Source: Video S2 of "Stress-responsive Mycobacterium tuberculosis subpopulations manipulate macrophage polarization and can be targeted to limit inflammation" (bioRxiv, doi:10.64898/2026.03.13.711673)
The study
The authors use fluorescent reporter strains and single-cell imaging to study how genetically identical Mycobacterium tuberculosis cells differ in their level of the chaperone GroEL2, in culture and inside human macrophages.

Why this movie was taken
It follows living infected cells over days. Human THP-1 monocytes, turned into resting (M0) macrophages with PMA, were infected for 2 h at 3 bacteria per macrophage, washed, embedded in a hydrogel and kept under flowing medium in a microfluidic device. The bacteria carry GroEL2 fused to mRuby (magenta, reports GroEL2 level) and a constitutive cytosolic GFP (green, marks all bacteria and serves for normalisation). Transmitted light is grey. One panel; each frame is a maximum projection of seven planes over 12.8 µm, 60x objective, every 4 h. Clock in hours, 0 to 56 h; the exact delay between infection and 0 h is not stated. Scale bar 10 µm.

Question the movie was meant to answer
How do the bacteria in individual macrophages, their two fluorescent signals, and the host cells behave over time?

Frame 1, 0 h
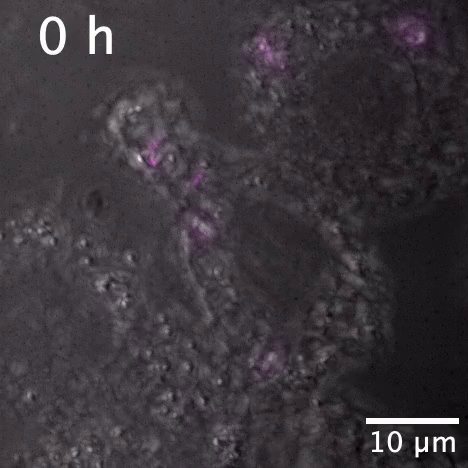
Several THP-1 macrophages lie spread and flattened, and some have already taken up *M. tuberculosis*. Macrophages normally engulf bacteria into phagosomes, then acidify these and fuse them with lysosomes. *M. tuberculosis* is known from other work to block much of this maturation, to damage the phagosome membrane through its ESX-1 secretion system, and to divide slowly, roughly once a day. GroEL2 is its essential chaperone, which helps fold proteins and is induced by stress, so GroEL2-mRuby reports how much of this capacity each bacillus holds, while constitutive GFP gives the reference. The experiment asks whether bacilli with different GroEL2 levels fare differently, and what becomes of their hosts.

The infection is at low burden now. The central macrophage carries about four small GroEL2-positive foci, two of them compact or rod-like within its blunt extension and others beside the nucleus and at the opposite side. A neighbour holds two more at its periphery, while the macrophage with refractile granules shows none. GFP is barely discernible, so GroEL2 relative to GFP cannot be judged by eye, and the blurred foci are probably out of focus. The hosts look intact, with smooth nuclear areas, granular cytoplasm and continuous margins. Whether each bacillus sits in a phagosome or the cytosol cannot be resolved.

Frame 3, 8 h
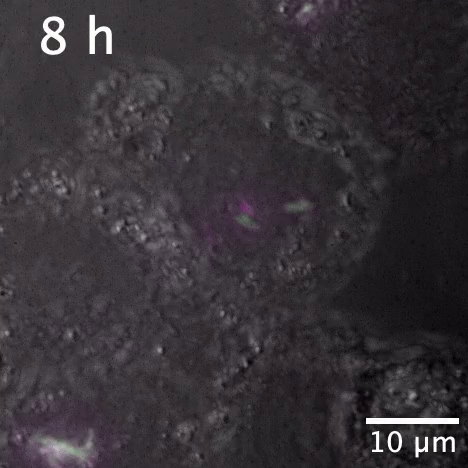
The macrophages are actively remodelling and moving their bacterial cargo, while the bacilli show unequal reporter balance. The central host has drawn in its blunt extension and spread broadly around its nucleus. Its bacilli, strung along the extension at 0 h, lay around the nuclear rim by 4 h and now cluster beside or over the nucleus, probably carried there by microtubule motors and cell reshaping. Two rods that held both reporters about equally at 4 h now lean toward GFP, while a focus touching one of them is dominated by GroEL2-mRuby, as were other foci from the start. This suggests different GroEL2 levels, or different GFP states, within one host, although focus also affects the balance.

Fewer bacilli are distinct than at 4 h, but overlap or loss from the imaged depth could explain this, so it is not evidence of killing. The neighbour with refractile granules, or a cell beneath it, now shows a bright dual-signal bundle of rods about 6 µm long. It appeared at 4 h because the whole field had slid about 5 µm, so it was probably already inside its host, just out of view, at 0 h. The same slide took most of the upper neighbour's bacilli out of view and probably brought in a rounded, granular cell. No host has visibly lysed.

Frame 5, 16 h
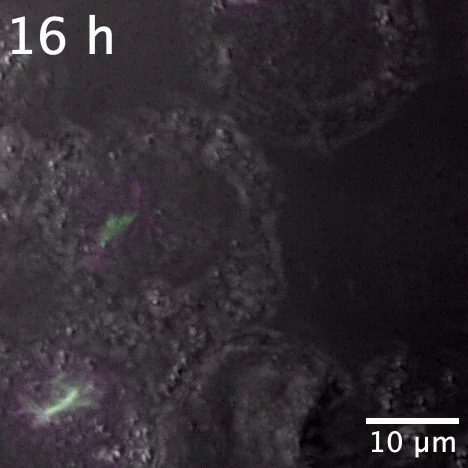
The bacilli of the central macrophage are gathering into one site, and the neighbour's bundle is being repositioned inside its host. The two GFP rods, separate at 8 h, met in a V by 12 h and now overlap in a short wedge beside the smooth nuclear area. Cytoskeletal transport or shared compartments probably bring them together; crowding makes growth unreadable. Between 8 and 12 h, while a debris particle beside the central host stayed still, the bundle moved nearly 6 µm, so this displacement belongs to the bundle or its host.

The central host's free edge now lies about 10 µm back from its 8 h position, but its upper neighbour and a cell below it shifted the same way, so most of this is collective sliding of the cells and gel, and migration is not shown. A granular lobe that appeared by 12 h was gone by 16 h, which does show reshaping.

Faint GroEL2-mRuby foci lie beyond the ends of the GFP wedge, probably other bacilli with a different balance, though focus could contribute. In the neighbour, the bundle keeps both signals and splays to about 7 µm, slightly longer and larger than at 8 h but too little changed to show replication. Both hosts remain spread and granular, without visible lysis.

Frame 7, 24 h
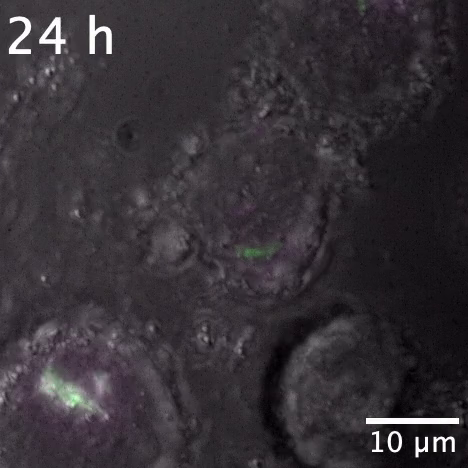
The macrophages are retracting and separating, while bacilli still move within them. The central host, broad at 16 h, has narrowed to a compact body with a round granular lobe at its side. The granular cytoplasm that linked it to its heavily infected neighbour has cleared, although it still touches the upper neighbour. The heavily infected neighbour has drawn in too, behind a curved margin, and a nearby cell without visible bacilli has rounded up, so this contraction need not follow bacterial load. Rounding can precede death, but margins persist and no lysis is visible.

The gathering I described at 16 h was temporary: by 20 h two GFP rods lay about 8 µm apart, each near GroEL2-mRuby foci, so they were probably not held in one tight compartment. Only one distinct GFP-bearing rod is visible now; at 4–5 µm it is longer than either rod at 20 h and may be two bacilli lined up. The GroEL2-rich, GFP-poor foci have faded almost away, through loss from the imaged depth, breakdown or falling GroEL2.

The neighbour's bundle has turned and become thicker and brighter, with a separate dual-signal patch beside it. It spans about 8–9 µm and covers roughly half as much area again as at 16 h, which fits slow growth, but repacking or host rounding could also expose or concentrate the signal. The diffuse GroEL2-mRuby haze may be out-of-focus light.

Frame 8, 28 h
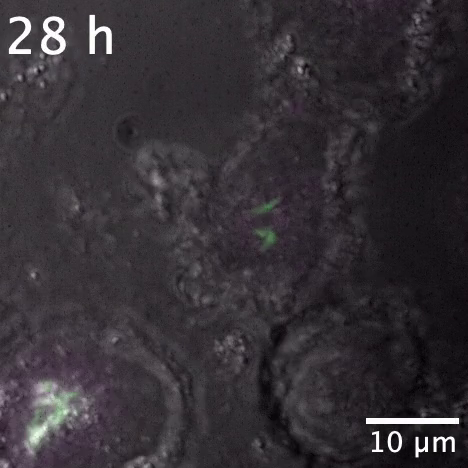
The central macrophage has reversed its retraction, so the compaction at 24 h was not the start of death. Granular cytoplasm again surrounds its smooth central area, and a granular lobe now reaches into the cell-free space.

Two separate GFP-bearing structures lie over that smooth area, a rod about 3 µm long and a short V with arms of roughly 2 µm, so the single rod at 24 h did not mean that bacilli had been killed. The V may be sister cells still joined after division, since mycobacteria often snap into a V, but two crossing bacilli would look the same. GroEL2-mRuby remains faint around them.

In the neighbour, the bundle has swung round and opened into several dual-signal arms over about 8 µm, beside a smooth area that may be the nucleus. Looser packing reveals more rods, and slow growth may contribute, but 4 h is too short for replication alone. Bright granules crowd the bundle, probably host vesicles. The rounded cell persists, and no host has visibly lysed.

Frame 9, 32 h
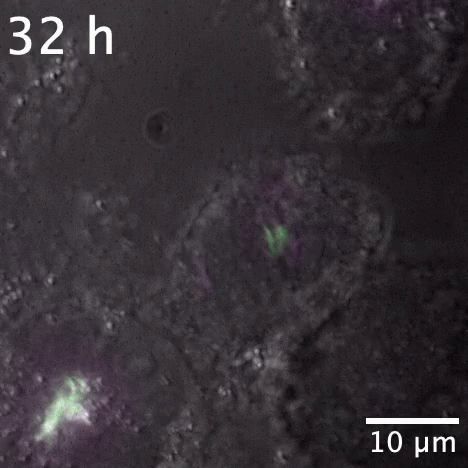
The macrophages are still reshaping and repositioning their bacilli. The central host has withdrawn the granular lobe and the cytoplasm that linked it to the upper neighbour, becoming a smooth-edged oval with a clear gap between the two cells. The rounded cell has lost its sharp, raised outline and now appears as low-contrast granular cytoplasm, so it probably respread, which argues against my suggestion that its rounding might precede death.

In the central host, the separate GFP-bearing rod and V have come together into a packet of roughly parallel rods about 3 µm long. Transport or host contraction explains this better than growth over 4 h. GroEL2-mRuby foci lie beside the packet, and an elongated one near the host margin shows little GFP, consistent with differing reporter balance, though depth could contribute.

The neighbour's bundle has repacked into a thick stem with a side arm whose tip is relatively rich in GroEL2-mRuby. It still spans about 8–9 µm, yet even in this compact form it covers about twice the area it did at 16 h and is brighter. Unpacking alone would not do that, so the bacilli have probably replicated. The overall GroEL2-mRuby to GFP balance of the bundle has hardly changed since 12 h.

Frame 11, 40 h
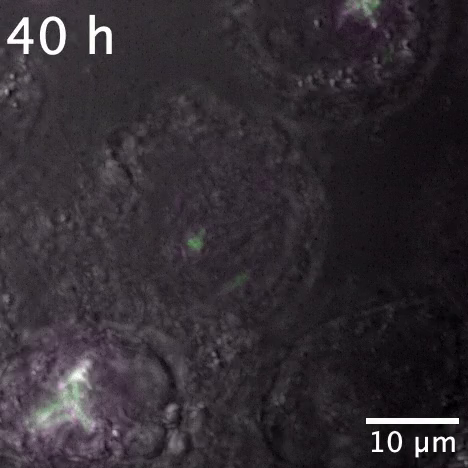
The most heavily infected macrophage, the neighbour carrying the bundle, is rounding up while its bacilli keep increasing. Its flat granular cytoplasm had gathered behind a curved edge by 36 h and now has a sharp margin with a smooth bulge on one side, either a membrane bleb or the displaced nucleus. This may be early injury from the bacterial load, but the same host showed a curved margin at 24–28 h that flattened by 32 h, another rounded cell probably respread, and the margin is still continuous. The bundle has opened into three arms, one especially bright in both signals. It now spans about 11 µm and covers about three times its 16 h area, so replication is likely, although unpacking adds to the spread. The GroEL2-mRuby haze now largely follows the host body, so out-of-focus light may not explain all of it; host autofluorescence is possible.

The central macrophage has respread. Its packet became a bent chain about 5 µm long by 36 h, then separated into a compact focus and a rod about 6 µm apart, so the bacilli were not permanently bound together. The upper neighbour, infected since 0 h, again shows a dual-signal cluster at the edge of view from 36 h, after its bacilli had mostly been out of sight, and it carried a separate short GFP rod at 36 h.

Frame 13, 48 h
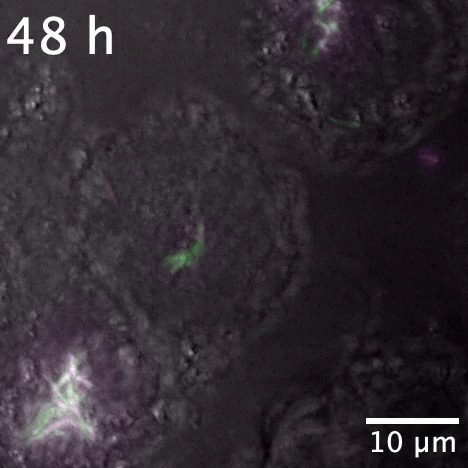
The heavily infected neighbour has recovered from its rounding, so my suggestion of early injury at 40 h is weakened. Its sharp, bulging edge persisted at 44 h but has since flattened into low-contrast cytoplasm. Its bundle has opened into a lattice 11–12 µm long, with several crossing rods and a curved strand relatively rich in GroEL2-mRuby beside a GFP-richer stem. It covers about four times its 16 h area, close to two doublings in 32 h, so the bacilli are probably growing in this host, though unpacking inflates the figure. GroEL2-mRuby has also risen relative to GFP since 32–36 h, so these bacilli may now hold more chaperone each. The GroEL2-mRuby haze surrounds both large bacterial clusters and is scarcely seen in the lightly infected central host, favouring out-of-focus bacterial light over general autofluorescence.

The central host contracted, then respread, while its V and rod converged into a bent chain about 6 µm long with a splayed end. The upper neighbour also carries a thin GFP rod away from its main cluster.

A GroEL2-mRuby rod lacking visible GFP appeared by 44 h in the cell-free space, with no host outline. It is probably extracellular; high GroEL2 or loss of cytosolic GFP through damage could explain it.

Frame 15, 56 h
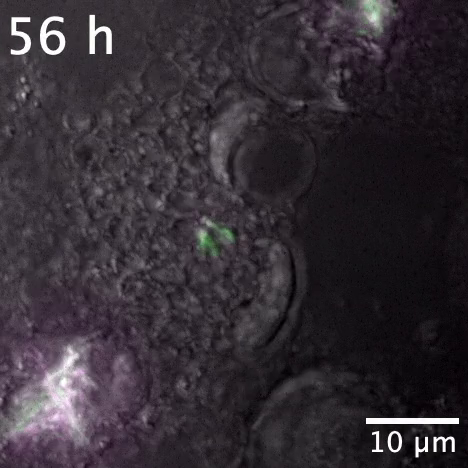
The central macrophage now appears to be dying, the first convincing host death here, although its neighbour carries far more bacilli. By 52 h its cytoplasm had turned finely granular and a smooth bulge had formed at its free edge. By 56 h the contents are coarsely vesiculated and smooth, rounded blisters, one about 9 µm across, swell from that edge, unlike its earlier reversible lobes. Ballooning suggests necrotic, lytic death, perhaps after ESX-1 damage, but apoptosis or a bacterium-independent cause remains possible without a membrane-integrity dye.

Its bacilli retain GFP, so they have not leaked their cytosol; the chain folded into a star, then a compact V of several rods 4–5 µm across. Their GFP-bearing area is about twice that at 16 h, so they had probably replicated slowly before or as the host failed. The upper neighbour has also lost its clear outline beside a smooth blister and may be failing.

The heavily infected neighbour keeps a margin and nucleus-like area. Its bundle now spans about 13 µm and covers about five times its 16 h area, and its GroEL2-mRuby has kept rising relative to GFP. More bacilli alone would raise both signals together, so more chaperone per bacillus is likely, although the haze around the bundle contributes. The extracellular rod disappeared by 52 h, perhaps washed away, taken up or out of focus.

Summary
Macrophages take up *M. tuberculosis* and carry it as they reshape, while the slow-growing bacilli maintain GroEL2 to fold proteins under stress. At 0 h the hosts were intact and the visible bacilli were few, GroEL2-mRuby-positive foci. By 4–8 h the central host held two rods with both reporters, which became GFP-dominated, and GFP-poor GroEL2 foci that faded by 24 h. A neighbour held a dual-signal bundle, which entered view when the field slid. The central host retracted by 24 h, was a compact oval at 32 h and had respread by 36 h, and its bacilli gathered and separated repeatedly. The heavily infected neighbour showed a curved margin at 24–28 h, rounded again by 40 h and flattened by 48 h, so rounding alone did not predict death. Its bundle grew from about 7 µm and 11 µm² at 16 h to about 13 µm and 60 µm² at 56 h, which points to replication although unpacking contributes, and it became richer in GroEL2-mRuby relative to GFP after about 36 h. The central host became granular by 52 h and vesiculated with large blisters by 56 h, probably dying, while its bacilli kept GFP.

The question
The movie answers partly. Bacilli in different hosts diverge: the central host kept a small, GFP-dominated group whose GFP-bearing area only about doubled from 16 to 56 h, whereas the neighbour's bundle expanded about fivefold and its GroEL2-mRuby rose relative to GFP (compare 16, 40 and 56 h). Signal balance also varies within the bundle. Hosts reshape reversibly, then the central one probably dies (52–56 h) while the heavily infected one keeps its margin; the upper host may be failing. Individual divisions, bacterial counts and calibrated GroEL2/GFP ratios cannot be read from projected, overlapping bacilli entering and leaving the field and imaged depth. With so few hosts, the movie cannot link GroEL2 level to growth or host death.

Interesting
The lightly infected host appears to die before its heavily loaded neighbour, whose bundle area doubled about every 17–20 h, an upper limit on growth speed because unpacking adds area. In mouse macrophages, host death also did not follow bacterial load, and the median bacterial doubling time was about 28 h (PMC9600446); in human macrophages, by contrast, large aggregates were the more cytotoxic and bacilli hardly grew until the host died (PMC5319838). Death may depend on bacterial location or phagosome damage; an unrelated cause is possible. I am fairly confident of the order, not the cause. Imaging galectin-3 and a membrane-integrity dye, with ESX-1 mutants and uninfected controls, would test it.

GroEL2-mRuby fell relative to GFP over roughly the first 12–16 h in the bundle, and in the central host's rods. The companion movie of the same strain in medium shows a similar early fall, so a macrophage-specific cause is not needed; recovery from handling or mRuby bleaching could explain it. The late rise in the bundle has no counterpart there, where the ratio keeps falling to 84 h, and bleaching would work against it, so crowding or host stress may induce GroEL2. Confidence is moderate, since haze and overlap contribute. The GFP-poor foci are a separate puzzle: mRuby resists extreme pH (PMC2633614), so acid-quenched GFP could explain them, as could damaged bacilli. Full-depth ratio imaging with a bacterial pH sensor could test this.

Central-host bacilli gathered by 16 h, separated by 20 h, packed together by 32 h and separated again by 40 h. They may share no stable compartment; I am moderately confident. LAMP1 or Rab7 labelling, faster imaging and nocodazole would distinguish vesicle transport from passive reshaping.

